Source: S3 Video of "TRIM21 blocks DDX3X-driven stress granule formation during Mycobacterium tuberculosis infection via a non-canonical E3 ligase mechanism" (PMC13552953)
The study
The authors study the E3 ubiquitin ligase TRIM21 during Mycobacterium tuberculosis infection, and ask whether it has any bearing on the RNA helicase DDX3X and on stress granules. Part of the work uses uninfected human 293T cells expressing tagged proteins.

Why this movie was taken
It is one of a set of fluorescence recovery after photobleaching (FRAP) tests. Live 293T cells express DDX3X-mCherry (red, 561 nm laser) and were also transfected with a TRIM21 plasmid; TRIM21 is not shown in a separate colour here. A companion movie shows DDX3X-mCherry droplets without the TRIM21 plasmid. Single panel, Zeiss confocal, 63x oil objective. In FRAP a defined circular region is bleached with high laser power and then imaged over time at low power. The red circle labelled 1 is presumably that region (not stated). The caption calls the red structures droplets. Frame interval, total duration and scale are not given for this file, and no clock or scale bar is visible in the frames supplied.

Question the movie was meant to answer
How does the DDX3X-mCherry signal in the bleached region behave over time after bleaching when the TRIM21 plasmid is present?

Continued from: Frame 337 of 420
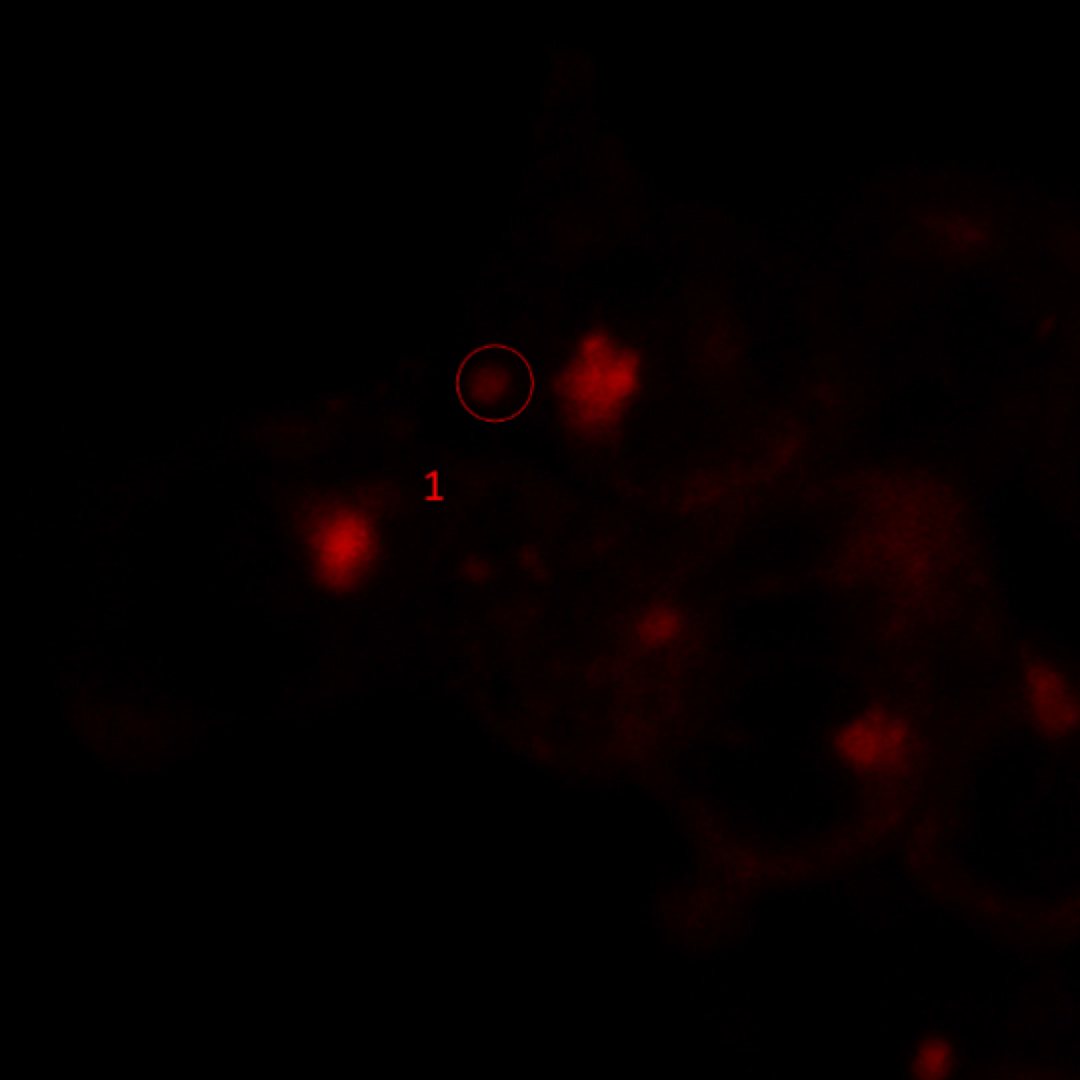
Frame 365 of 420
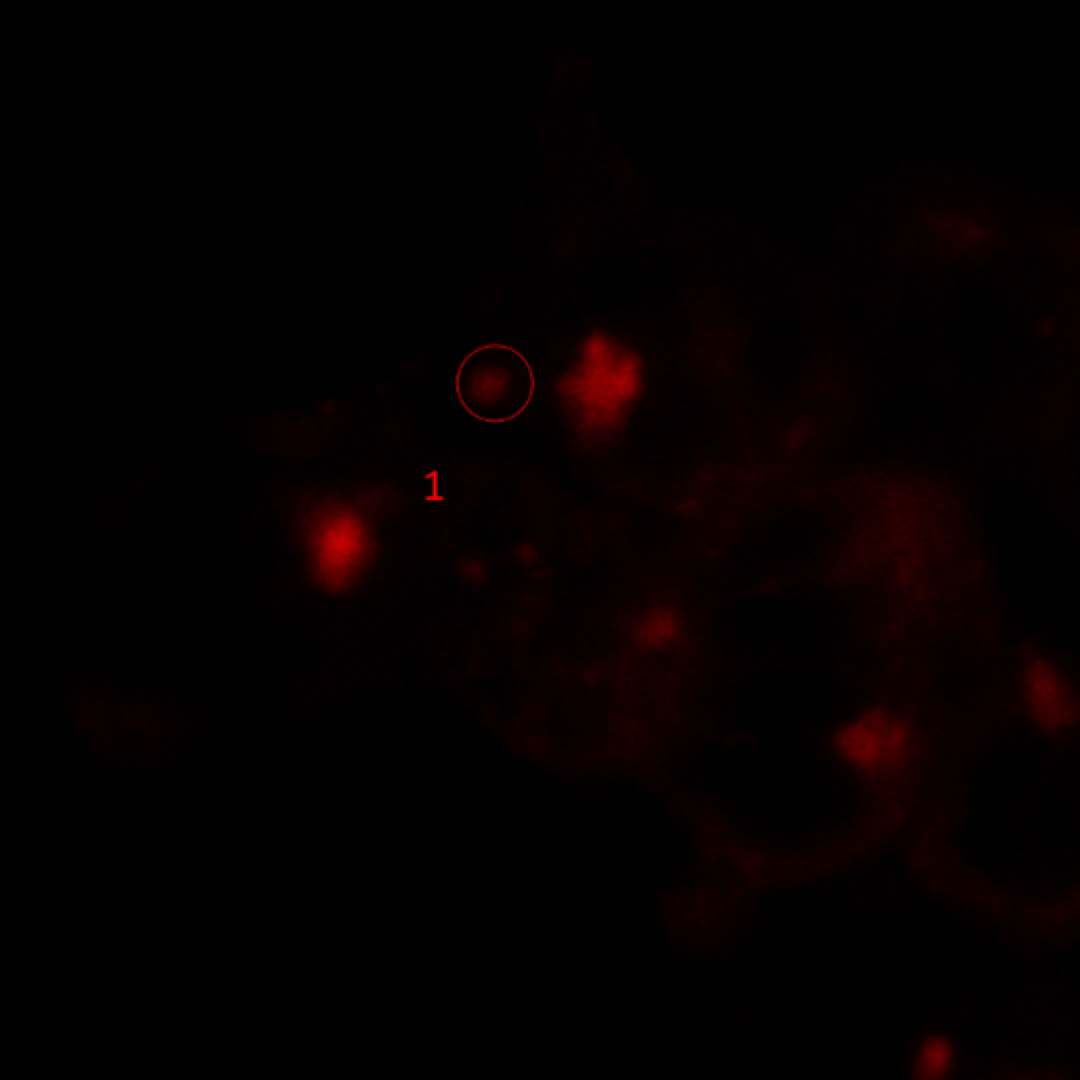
The bleached droplet adds a little more bright DDX3X-mCherry and now holds about 25% of the lost signal back, while the unbleached condensates on either side do not gain. Most of its helicase remains dark, through tight retention or a scarce bright supply.

The close pair of small puncta below the droplet, blurred together at frame 337, separates again into two clear spots at frame 358, when the upper one moves off by part of its width and brightens above its partner. That argues against fusion; a shift in depth or a brief contact explains the blurring better.

The large lobed condensate stops creeping toward the droplet and edges back by less than a twentieth of its width, its lobes intact. The faint strand of cytoplasmic DDX3X beyond it, toward the probable nucleus, becomes patchier, perhaps as cytoplasm rearranges or moves through the focal plane. TRIM21's contribution remains unresolved.

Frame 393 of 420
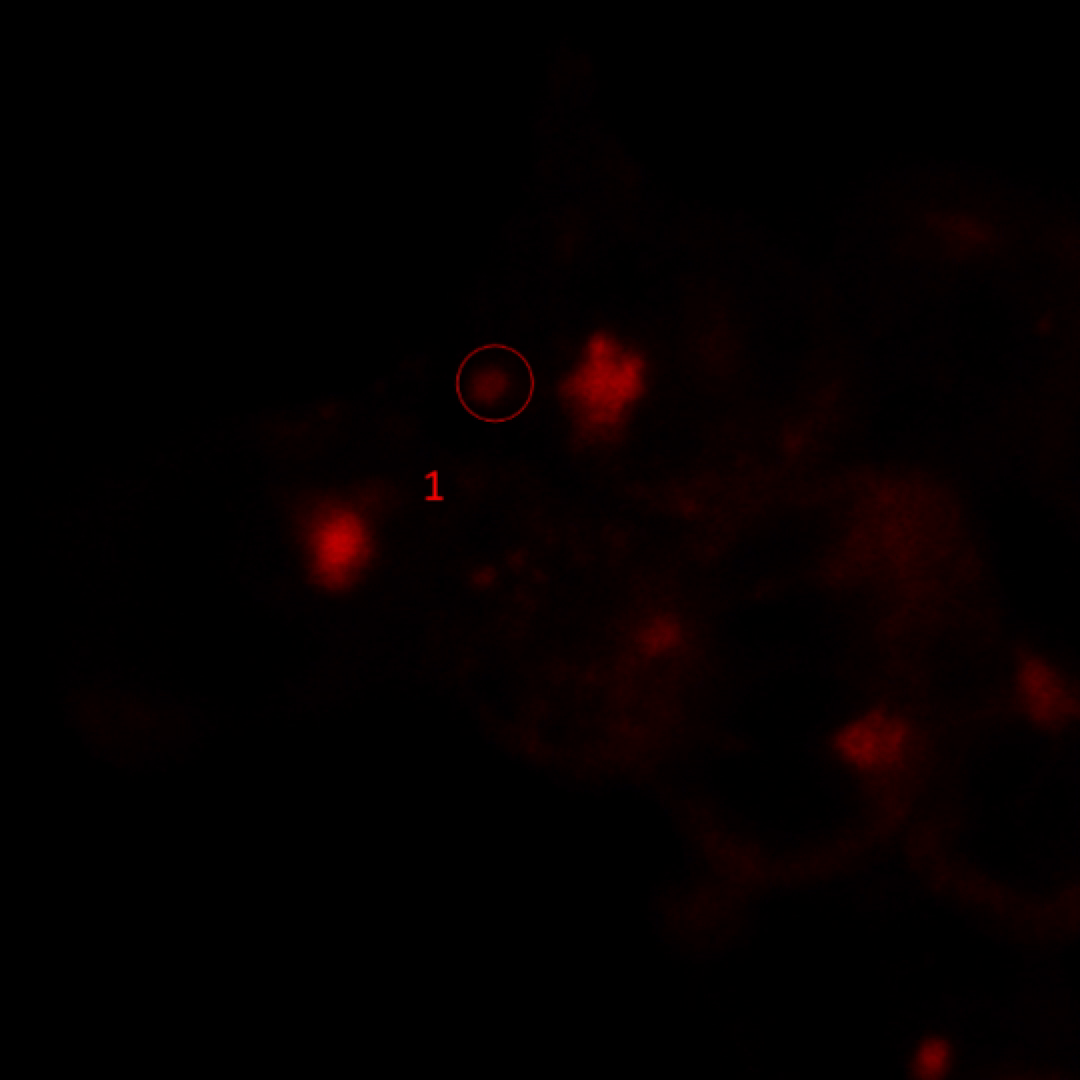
The bleached droplet has regained roughly 27% of its lost DDX3X-mCherry by frame 393, still gaining slowly with no clear plateau. Nearly all of the recording has passed, so the helicase that exchanges readily is a minority, unless the cytoplasm offers too few bright molecules. The bright condensates on either side show no such rise.

The small puncta below the droplet keep moving independently. The upper member of the former close pair fades and drifts toward the third punctum, mostly between frames 370 and 379. That third punctum then steps toward it in the single image step at frame 393. Together these movements close about a third of the distance between them, without contact. Such separate movements suggest local jostling or intermittent transport rather than attraction between them. The large lobed condensate edges slightly farther from the droplet, by a twentieth of its width or less, and keeps its lobes. TRIM21's contribution remains unresolved.

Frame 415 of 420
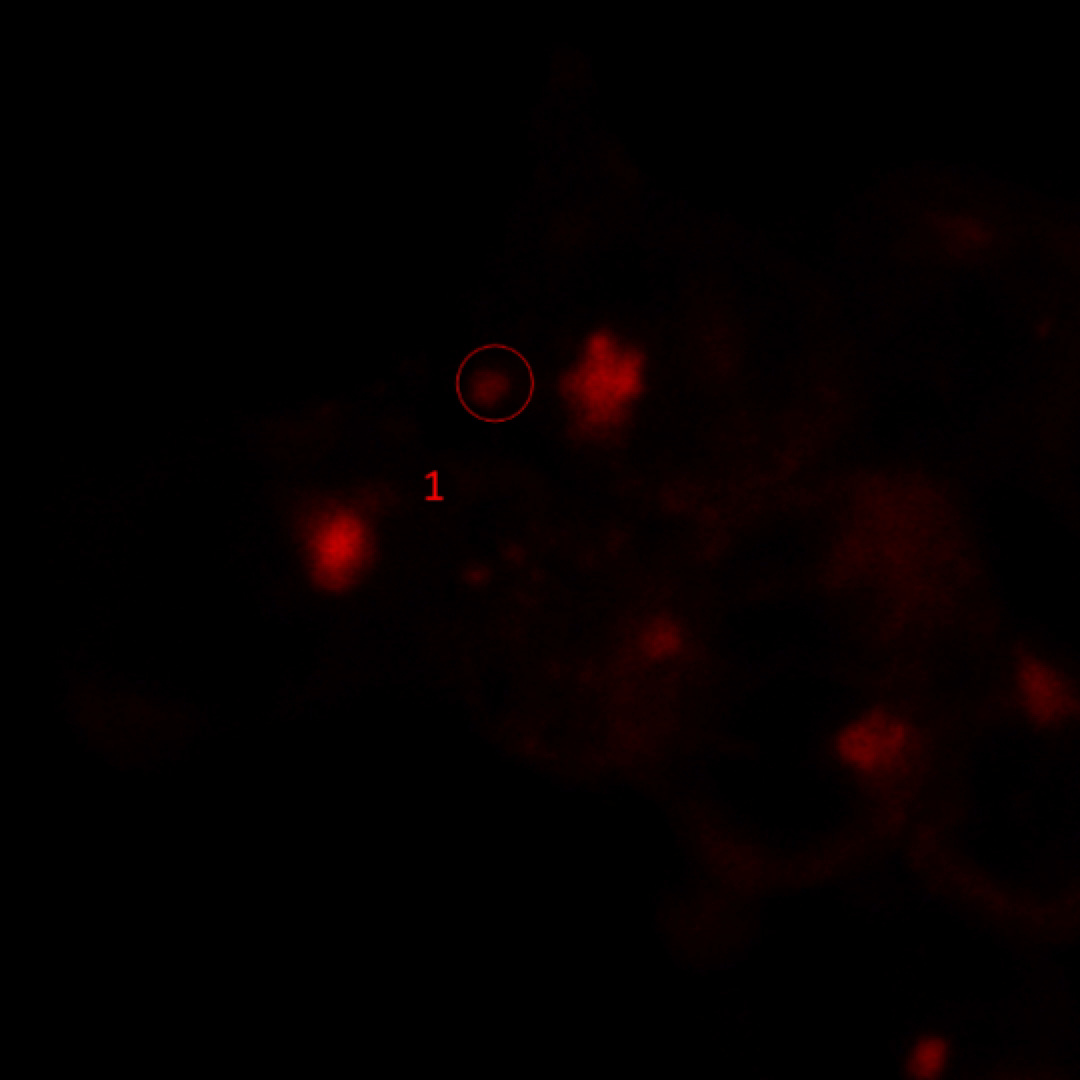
The bleached droplet ends the recording partly refilled: it is about two-thirds brighter than just after the bleach, with some 27% of the lost DDX3X-mCherry signal back and still rising slightly, but it reaches only about half of its original level. The bright condensates on either side do not rise with it. With the TRIM21 plasmid present, this droplet therefore exchanges its helicase slowly and incompletely over 57 images, so most of it is probably held in place or waiting on a scarce supply of bright molecules. In the companion movie without the plasmid, a droplet regains roughly three-quarters or more over a similar number of images. That fits less exchange with TRIM21, but one droplet each, with image intervals and expression levels unknown, cannot show that TRIM21 causes it.

At frame 400, the third small punctum below the droplet steps back from its neighbours, which fits back-and-forth jostling better than directed approach. At about the same time, two faint DDX3X spots nearer the probable nucleus fade and the mid-sized condensate looks rounder. Such simultaneous changes suggest a slight shift in depth rather than dissolution or compaction. The large condensate stays lobed, still fitting viscous, gel-like or clustered material.

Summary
These 293T cells concentrate DDX3X-mCherry, an RNA helicase, into condensates above a weak, dilute pool. In other work, DDX3X's disordered ends take part in phase separation and stress granule formation (PMC12392093), and ATP hydrolysis by a related helicase lets its granules disassemble (PMC5096884). FRAP tests exchange: bleaching darkens mCherry without removing DDX3X, so signal returns mainly as bright molecules replace dark ones.

The small droplet is steady until frame 14 and loses about 70% of its signal by frame 15. It then refills slowly, regaining about 9% of the loss by frame 43, 20% by frame 169 and 27% at the end, fastest early and with no clear plateau. Unbleached neighbours stay level or dim by a few percent. Most of the helicase probably exchanges slowly, or too little bright DDX3X is available nearby.

The large adjacent condensate shifts back and forth but stays lobed, which suggests viscous, gel-like or clustered material. A small distant condensate instead goes from two lobes to one compact body between frames 99 and 127. Each microscope image fills seven frames of the file and the interval is unknown, so rates in seconds are unavailable.

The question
With the TRIM21 plasmid present, the bleached DDX3X-mCherry signal drops sharply and recovers slowly and only partly: about 27% of the loss over 57 images, ending at about half the original brightness. The gain is confined to the droplet, so focus or illumination does not explain it, though reversible mCherry darkening could add to the early rise, as other fluorescent proteins do in FRAP (PMC4169462).

In the companion movie without the plasmid, a droplet regains roughly three-quarters or more over a similar number of images. The pair therefore fits slower or less complete exchange with TRIM21. It cannot prove it: there is one droplet each, image intervals and expression are unknown, and the companion droplet lies beside much brighter DDX3X, which may supply it better. Without a plateau, a half-time or mobile fraction would be a guess. Because the whole droplet was bleached, slow exchange and scarce supply look alike.

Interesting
The droplet's centre and rim brighten by similar fractions. Exchange across its surface may be slower than mixing inside, as described for some condensates in which whole-body bleaching recovers slowly but partial bleaching recovers fast (PMC9758202). The droplet is too small here to be sure. Bleaching half of a larger condensate, with and without TRIM21, would test this.

The distant condensate's lobes draw together between frames 99 and 127 and stay so, its total signal at first little changed while its centre brightens. The lobes may have merged, meaning some DDX3X condensates can still flow. Yet they had drawn together and parted once before, between frames 36 and 64, which favours turning or a change in depth. Fast z-stacks tracking volume would distinguish these. The large condensate's persistent lobes suggest that condensates may differ in material state, perhaps with age, size or RNA content.

The large condensate wanders reversibly while the bleached droplet barely moves (frames 64 to 106 and 169 to 211). It may be tugged intermittently, or the droplet may be anchored or in a quieter cell region. The motion is fairly certain, the cause is not. Imaging microtubules and cell borders, then adding nocodazole, would help.

